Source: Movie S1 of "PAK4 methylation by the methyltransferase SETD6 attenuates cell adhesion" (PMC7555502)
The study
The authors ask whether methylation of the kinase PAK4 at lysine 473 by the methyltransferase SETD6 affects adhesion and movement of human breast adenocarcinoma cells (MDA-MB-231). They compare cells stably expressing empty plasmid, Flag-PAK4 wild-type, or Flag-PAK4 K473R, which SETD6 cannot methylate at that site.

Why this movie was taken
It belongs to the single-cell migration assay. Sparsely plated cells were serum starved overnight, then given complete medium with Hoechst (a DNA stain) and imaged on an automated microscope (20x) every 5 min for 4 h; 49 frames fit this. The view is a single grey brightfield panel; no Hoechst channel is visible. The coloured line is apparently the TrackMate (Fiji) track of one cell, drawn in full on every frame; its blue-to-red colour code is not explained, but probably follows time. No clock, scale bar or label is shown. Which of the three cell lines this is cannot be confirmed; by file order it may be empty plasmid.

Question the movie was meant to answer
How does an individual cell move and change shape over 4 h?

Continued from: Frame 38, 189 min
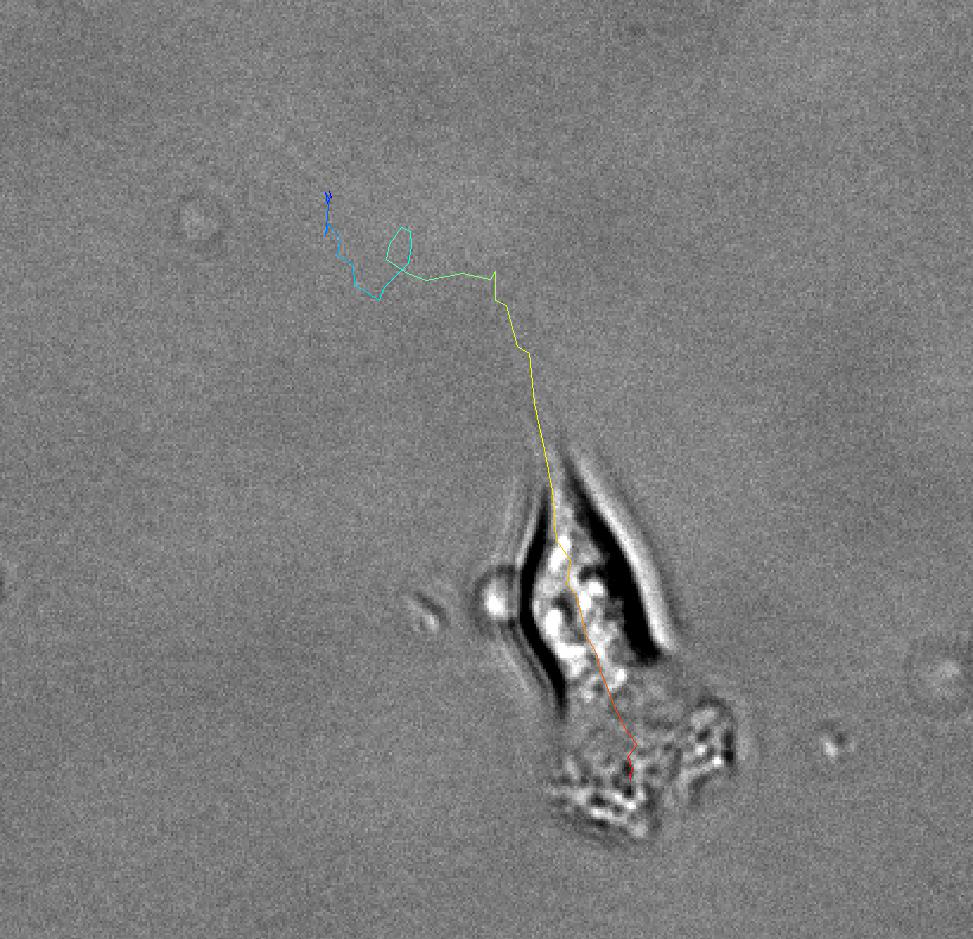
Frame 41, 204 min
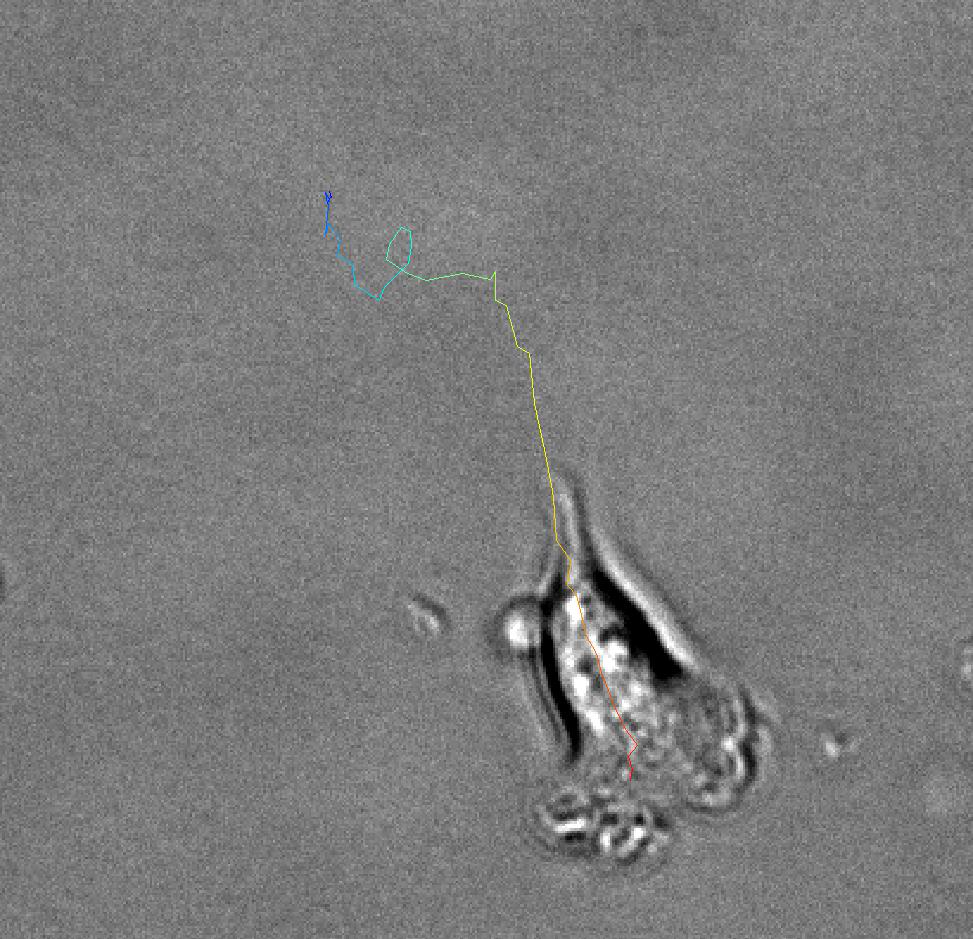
The cell again moves its contents faster than its rear, while its two fronts merge and separate, and the side lobe becomes the larger of the two. The granules around the nucleus advanced in two bursts separated by a near-pause at 194-199 min, ending about twice as far forward as the attached sphere moved, while substrate debris stayed put. The rear drew into a thin tail whose tip barely moved until 199 min, then shortened modestly by 204. Some grip has probably returned there, so the weak hold I called brief at 189 min seems to recur. Actomyosin contraction could be emptying cytoplasm from the tail before its adhesions fail.

At the front, the gap filled with one continuous ruffling edge by 194 min, then reopened by 199. The side lobe has since spread into a rounded sheet with curved ruffles along its rim, while the forward tip became a compact, ruffled cap that gained little ground. Actin assembly is probably shifting toward the side lobe, but the granules tilt only slightly that way, so turning is not yet established.

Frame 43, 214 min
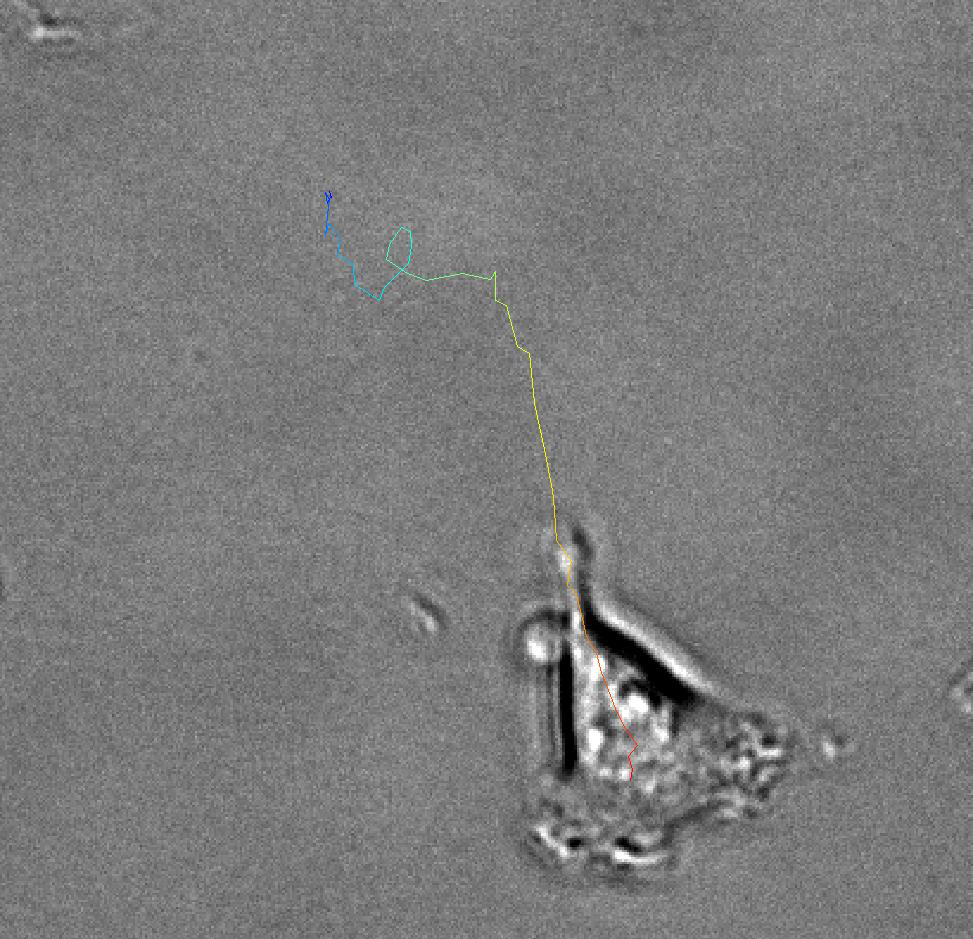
The cell is pulling in its tail while its two fronts join into one broad, two-cornered leading edge. The tail tip shortened modestly by 209 min and about twice as far by 214, leaving a thick stub, so the grip I inferred at 204 min is probably failing as actomyosin tension draws it in. The granules around the nucleus also advanced faster in the second step and, over both, about as far as the tail tip. The sphere lagged, then shifted inward as its flank straightened, suggesting that side is under tension too.

At the front, the side lobe's rounded sheet condensed into a ruffled tip by 209 min, then spread again farther out. The forward cap widened with little forward gain, and its notch with the side lobe became one shallow, inward-curving edge. Actin assembly probably persists at both corners, with adhesions holding the flat sheet between them. The granules travelled between the corners, so the cell is not simply turning toward the side lobe.

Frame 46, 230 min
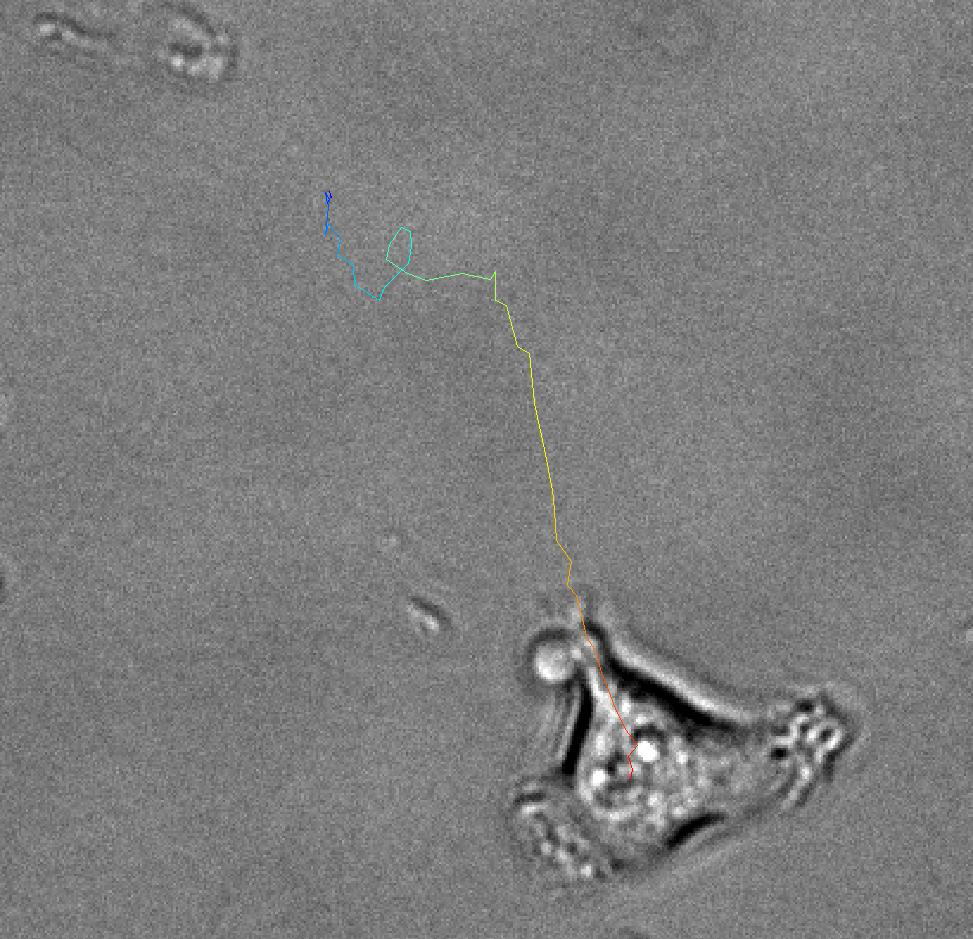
The cell is splitting its front into two diverging arms, and its nuclear region slows between them. The side lobe pushed outward in every step, following a thin extension that by 220 min reached a speck of substrate debris just beyond it; by 225 the arm's head had run over the speck, and by 230 it was a compact ruffling head on a narrower arm. The forward cap ruffled briefly at its sphere-side corner, then narrowed into a lobe angled away from the other arm. The broad leading edge I described at 214 min was therefore short-lived: between its corners, the ruffles faded and a smooth, sharp edge formed by 230 min, as actomyosin tension between two gripping corners could produce.

The tail shortened until about 225 min, then held as a pointed stub with faint strands, probably retraction fibres. The granules around the nucleus kept advancing, but more slowly than at 214 min and slowest in the last 5 min. Opposed traction from the two fronts and a remaining rear grip could both restrain them. The side arm now gains more ground, but the granules have not swung toward it, so a turn remains unproven.

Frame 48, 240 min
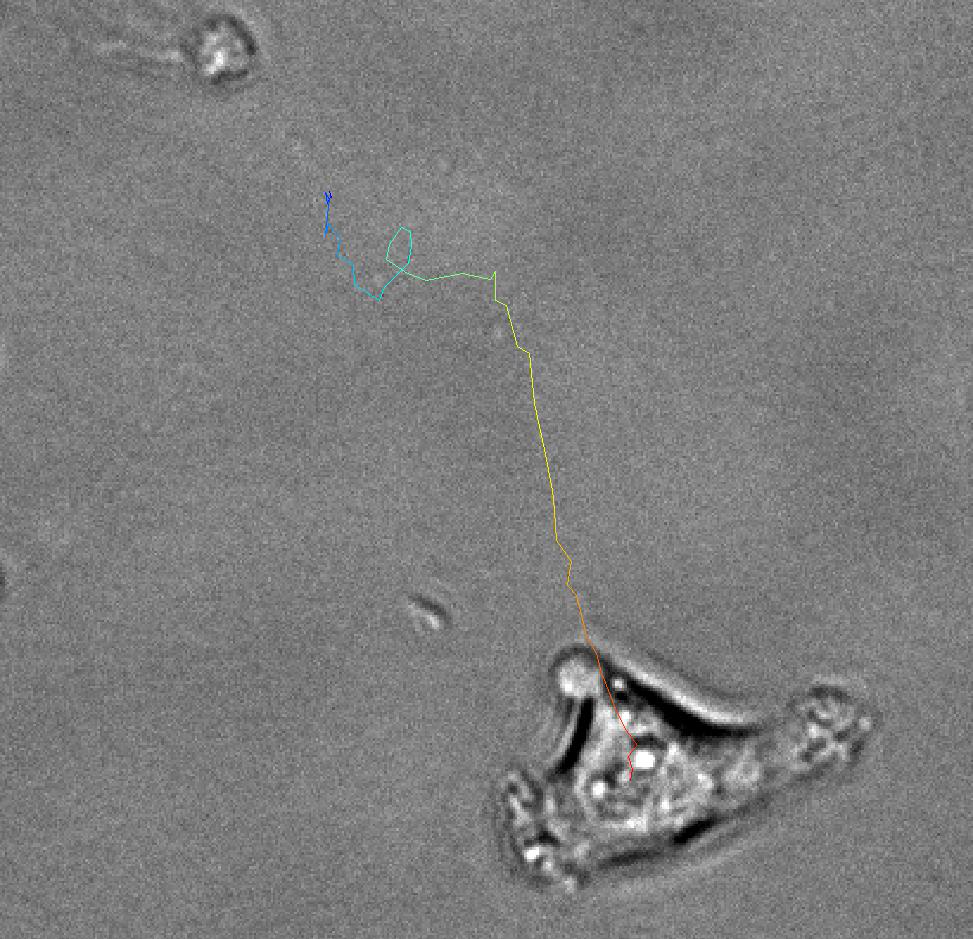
The cell ends the movie spread between two opposed fronts, with its rear still coming in and its nucleus almost stopped. The tail stub blunted, and its faint strands, present at 235 min, are gone by 240. The attached sphere moved inward steadily, while the granules around the nucleus covered less than half that distance, and in these 10 min less than a third of what they covered in 5 min at 214. Rear adhesions are probably giving way to actomyosin tension while the two fronts hold the nucleus between them.

The side arm crept outward, more slowly than before, and refractile cytoplasm entered its base by 235 min; the other front's ruffles faded, then returned as a granular rim facing away from it. The edge between the arms straightened and lengthened, as opposed traction could produce. The nuclear granules favoured neither arm, so a turn is unproven.

Overall, the cell shifted from hesitant, multipolar probing to persistent travel after about 2 h, then to a near-stop as its front split. The track's end lies among the nuclear granules, supporting my reading of its direction. One cell cannot show whether PAK4 methylation affects this behaviour.

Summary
This cell crawls by extending actin-driven protrusions, gripping the substrate and contracting its body forward as rear adhesions fail, although no molecule is labelled here. From 0 to about 107 min it was multipolar: lobes appeared and collapsed on several sides. Around the release of its long rear process (51-56 min) the nuclear region did advance, from about 46 to 66 min, but by 92 min it had been carried back about as far, so release did not give lasting travel. The whole view drifted slowly until about 125 min. Over the first 97 min that drift nearly equals the apparent shift of the nuclear granules, so the early track combines drift with a real forward-and-back excursion. The old rear corner detached by 117 min and the competing lobe became passive by 128. A thin rear sheet spread back toward the old corner's site at about 123-138 min, even as the nuclear region set off along the forward arm from 133. The sheet released by 143 min and the tail by 148. The body then travelled persistently over nearly still debris, while its rear alternately lagged and caught up. From 214 to 240 min the front split into two arms, the cell spread across them and the nucleus almost stopped.

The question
The movie answers clearly for this one cell. It changed from a stretched, multipolar shape (0-107 min) to a spindle (128-143), then a compact, elongated body behind a ruffling front (153-214), and ended broad and two-armed (240). Movement was intermittent: a forward excursion (46-66 min) undone by 92, a sideways lurch around 117, then mostly directed advance from 133, slowing after 214 and nearly stopping by 235. The lurch and the jumps at 143-153 min accompanied rear release, while front shape changed continually. Without a scale bar I cannot give speed, and the track before about 125 min needs drift correction. The movie says nothing about PAK4 methylation, because the line is unconfirmed and no comparison cell is shown.

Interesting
1. Persistent travel followed loss of the rear anchors and of the competing lobe (117-148 min). Rear release may help set polarity, or polarity may cause release; a slow serum response could also explain the delay. In Dictyostelium, myosin-driven rear retraction can start migration away from a repellent (PMC5863766). Here release alone was not enough, because the first one (56 min) led to an advance that reversed and a later rear corner spread again before letting go. The sequence is clear, the cause uncertain. Paxillin and Rac-sensor imaging, with local laser cutting of the tail, could test it.

2. The attached sphere sometimes outran, lagged or opposed the nuclear granules (117-138, 148, 169-174, 194-204 and 230-240 min). It may report cortical flow or rear stretching separate from nuclear movement. I am fairly confident of the mismatch, not its cause. Coated beads tracked with labelled cortical actin and nuclei, with or without myosin inhibition, could test this.

3. The front split again late, with a taut edge between the arms as the nucleus slowed and nearly stopped (225-240 min). Opposed traction may end persistent runs, but one event is weak evidence. Traction-force microscopy over longer recordings would show whether splitting precedes slowing or turning, and whether K473R changes its frequency.

